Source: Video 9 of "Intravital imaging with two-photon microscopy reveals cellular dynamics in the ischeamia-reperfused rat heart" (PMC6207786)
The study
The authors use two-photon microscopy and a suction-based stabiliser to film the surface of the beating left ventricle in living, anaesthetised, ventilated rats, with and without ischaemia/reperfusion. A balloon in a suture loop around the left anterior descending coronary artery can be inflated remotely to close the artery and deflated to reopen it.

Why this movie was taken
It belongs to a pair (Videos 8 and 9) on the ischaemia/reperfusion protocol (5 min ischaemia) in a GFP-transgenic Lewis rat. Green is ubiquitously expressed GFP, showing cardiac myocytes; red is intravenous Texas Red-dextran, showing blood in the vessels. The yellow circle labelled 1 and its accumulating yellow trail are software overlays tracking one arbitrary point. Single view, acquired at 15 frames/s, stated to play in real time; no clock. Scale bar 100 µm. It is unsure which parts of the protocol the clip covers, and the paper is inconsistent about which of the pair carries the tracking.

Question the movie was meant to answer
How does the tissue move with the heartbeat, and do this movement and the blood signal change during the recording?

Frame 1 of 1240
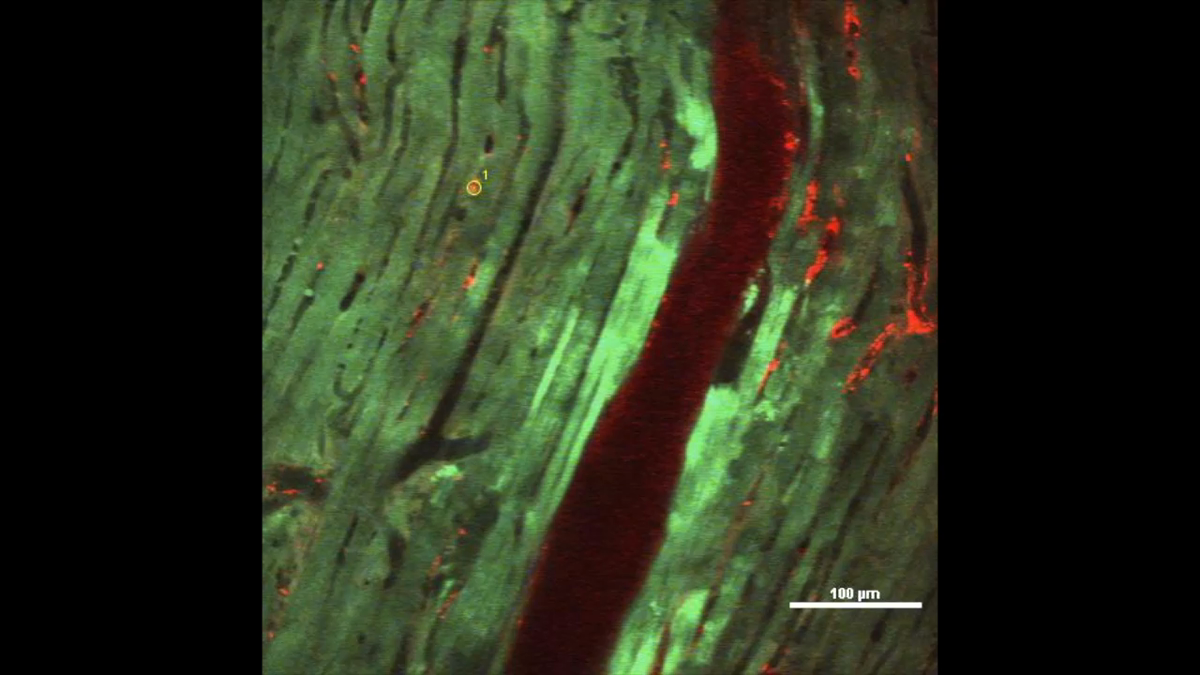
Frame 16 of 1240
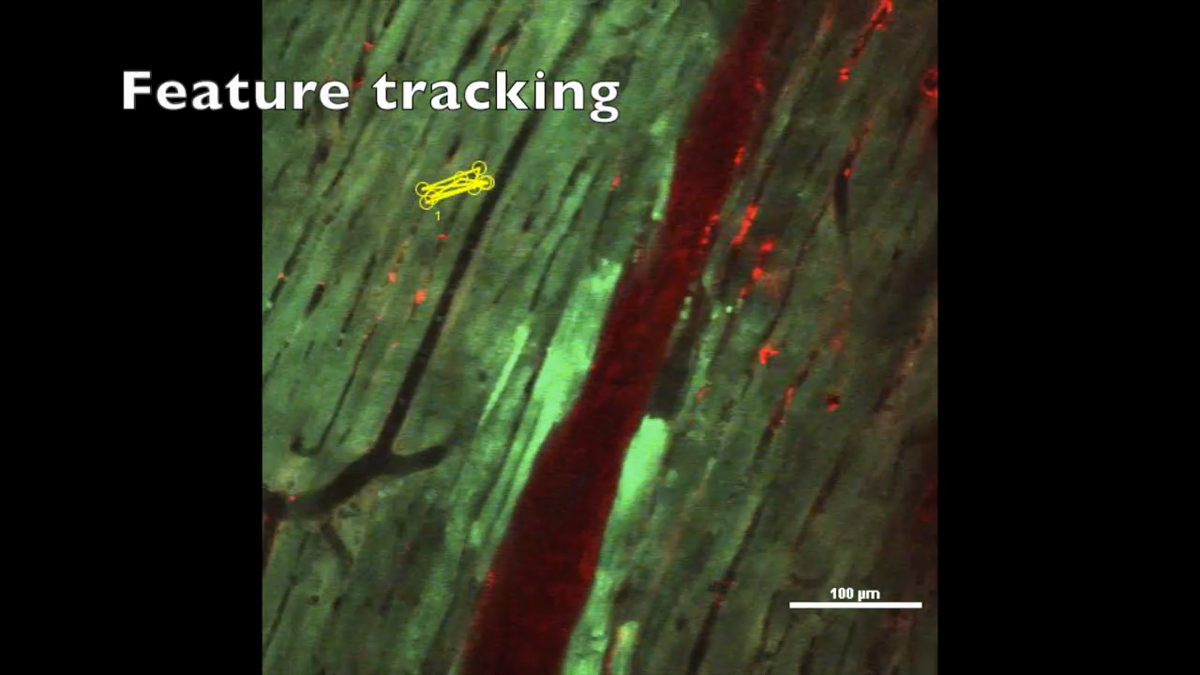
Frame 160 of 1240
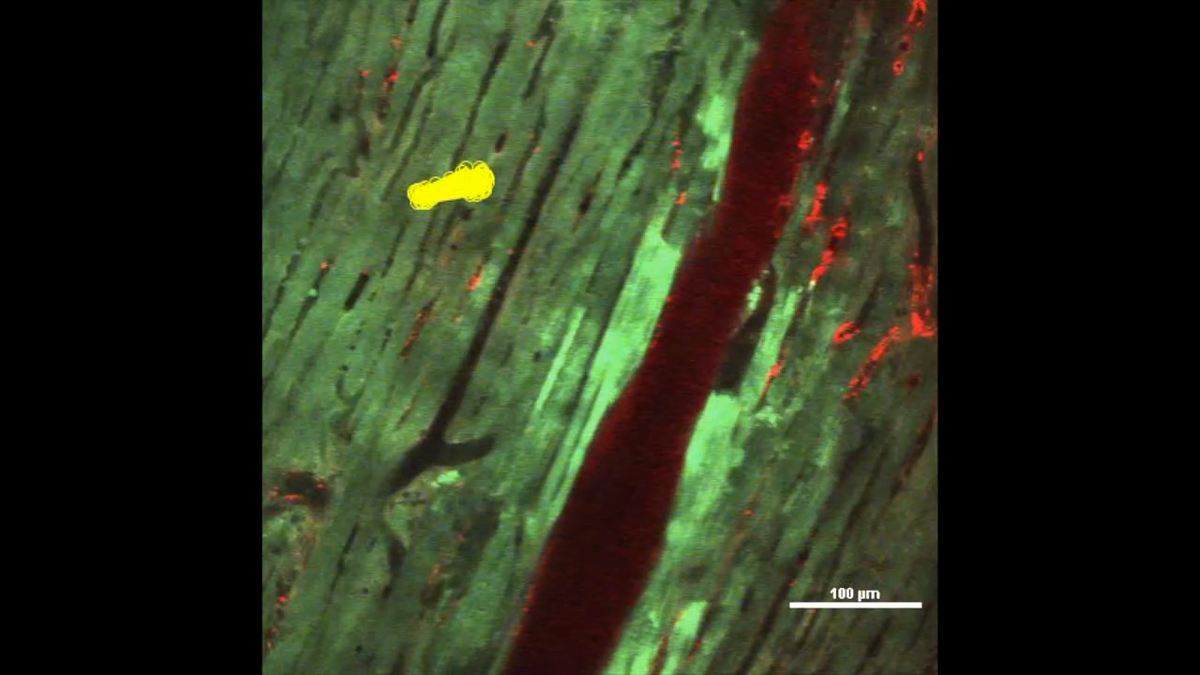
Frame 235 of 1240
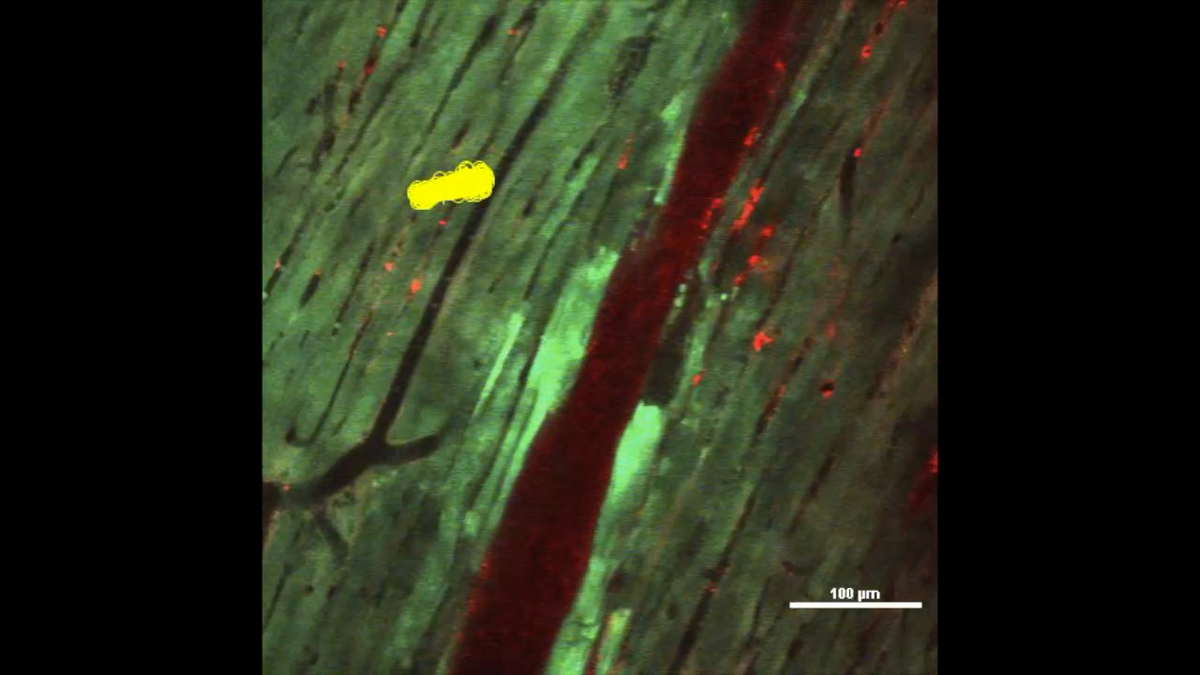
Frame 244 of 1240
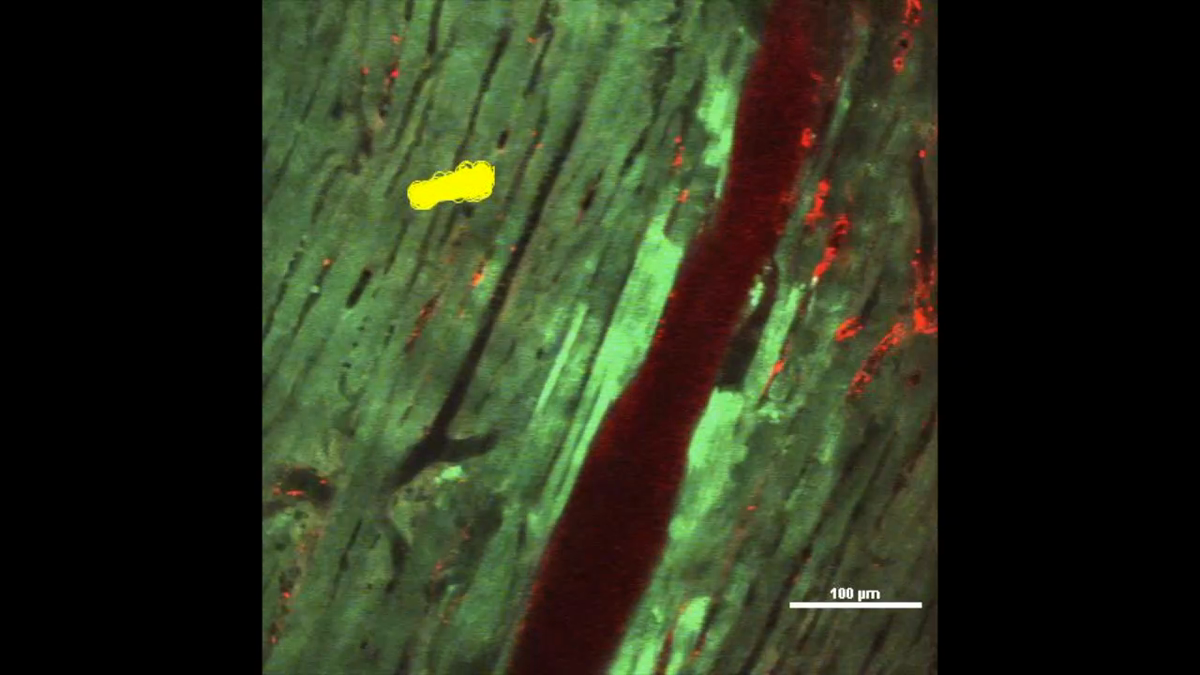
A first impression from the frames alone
A branched channel stays dextran-free throughout, yet seems to run into a dextran-laced patch. Seen: the trunk and its side branch stay dark at baseline (frames 16, 142, 244), under the ischaemia title (425-567) and after reperfusion (992-1240), while the wide vessel nearby always carries dextran. At some phases the trunk runs toward tissue laced with dextran (235, 1204, 1237). Known: lymphatics exclude fresh intravenous dextran, and their surroundings can hold macrophages that take up leaked tracer. Inference: an epicardial or subepicardial lymphatic with an associated phagocyte-rich site is possible. A closed or red-cell-filled blood vessel would also look dark. Lymphatics are not mentioned in the background.

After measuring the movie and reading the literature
Dark, dye-free branched channel in rat heart muscle
In one beating rat heart a small forked channel shows no detectable blood dye in any of 351 measurable frames, but thin streaks beside it are equally dye-free, so the missing dye alone cannot tell a lymphatic from a poorly filled blood vessel.

What cannot be tested comes first: the wall, contents and flow of the channel. No stain, second tracer or z-stack exists for this field, and the flow trace was uninformative. What follows is one channel in one rat.

The forked channel is real and dye-free. I followed the fork and compared its red signal with what green bleed-through predicts. The channel had no detectable excess in 351 of 351 usable frames, whereas the wide vessel beside it had a clear excess in 351 of 351. Another 63 frames were unusable, mostly where the fork left the field or the tracking trail covered it.

This does not show a lymphatic. Thin dark streaks between the myocytes, which may be capillaries or clefts, were equally dye-free in 350 of 351 frames. The trunk is straight, even and about 12 µm wide, while a review describes terminal cardiac lymphatics as irregular, tortuous and mostly wider, though not always. I favour a blood vessel that shows no dye, at about 55%. One result counts against me: Fig. 4c shows small vessels carrying dye before ischaemia, as do capillaries in Video 3. So this channel does not look like an ordinary perfused vessel, and lymphatic (25%) and tissue cleft (20%) stay open.

The link to the patch is partly confirmed, but at other times than stated. Fork and node join in 24 of 87 baseline frames, against 0 of 87 for a mirrored control point, and in 0 of 121 frames after reperfusion. At frames 1204 and 1237 a gap remains. The section shifts with the beat and with drift, and the authors say movement in z is missing.

The patch is not laced throughout. It is a dark node with a few fixed red flecks until about frame 1110, when an orange mesh appears; all 7 measured late frames exceed all 87 baseline frames. The rise persists in frames matched for fork-node separation, which speaks against drift alone, but the mesh also changes within a beat and the matching is a weak measure of depth. New leakage and a new section through a dye-bearing wall are about equally likely.

Video 8 shows the same field and is not a repeat. I opened all four main figures. The channel is visible, unmarked, in Fig. 4a; neither the text nor the supplement describes it. The nearest known result is unfilled coronary capillaries after injury in mice. What remains is an unexplained detail of low interest.

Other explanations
1. Lymphatic capillary or pre-collector, with dye-laden cells or leaked dye at the node: about 25%. For: forked, dye-free in 351 of 351 frames beside a dye-filled vessel. Against: streaks share the lack of dye (350 of 351); a review describes terminal cardiac lymphatics as irregular and tortuous, mostly 20-100 µm, and rat collectors close to cardiac veins, though it also quotes 15-20 µm for some.

2. Non-vascular cleft or interstitial channel: about 20%. For: no wall or flow resolved. Against: tubular, forked, even calibre.

3. Channel and patch only overlap in projection (separate from identity): about 20%. For: not joined in 63 of 87 baseline frames or in any of 121 after reperfusion. Against: 24 of 87 joined against 0 of 87 for the control point.

4. The late mesh is new dye leaking or being taken up after reperfusion: about 45%. For: 7 of 7 late frames exceed every baseline frame, and the rise persists when frames are matched for how separated fork and node look (0.044 against 0.002, 2 and 12 frames; 0.056 against 0.003, 5 and 51 frames); the paper reports dye entering tissue by 15 min after reperfusion. Against: the mesh changes within the beat (frames 1168 and 1177), the fork sits about 66 px further right and 19 px higher, and the paper cannot follow z, so a new section through a dye-bearing wall is as likely. The matching is a weak proxy for depth.

5. Bleaching or display scaling: below 5% (positive control in every period).

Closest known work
Nearest opened: PMC6803816 (passages). In beating mouse hearts some coronary capillaries do not fill with an intravenous plasma tracer after ischaemia-reperfusion. Same: tracer-free beside filled vessels. Differs: there after injury and with clots; here already at baseline, larger, identity unproven. What is left as new is only one unexplained dye-free forked channel in one rat.

PMC3926219 (opened at passages): anatomy of cardiac lymphatics, calibre and shape; no live film in what I read.

PMC6079295 (opened at passages): beating mouse heart with Texas Red 70 kDa dextran and about 10 µm out-of-plane motion with breathing; no dye-free channel in what I read.

PMC6207786 (source, opened): same movie, channel visible but not described.

PMC8376913, PMC7875498 (abstracts only): macrophages with cardiac lymphatics; relevant only if this is a lymphatic.

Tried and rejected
- Fixed line regions: several trunk lines missed the lumen (frames 142, 1099, 1204), replaced by tracked segmentation.
- Small rise of channel red after reperfusion as dye entry: not accepted, follows the fit intercept and green haze.
- Flow by kymograph: uninformative at 5 frames/s, with trace drift at the far end.
- My first view that drift alone explains the late mesh: weakened, because the rise survives matching by fork-node separation. Leakage and a new section are now about even.
- First-draft 65% for a blood vessel: lowered to 55% because Fig. 4c shows dye in small vessels before ischaemia.

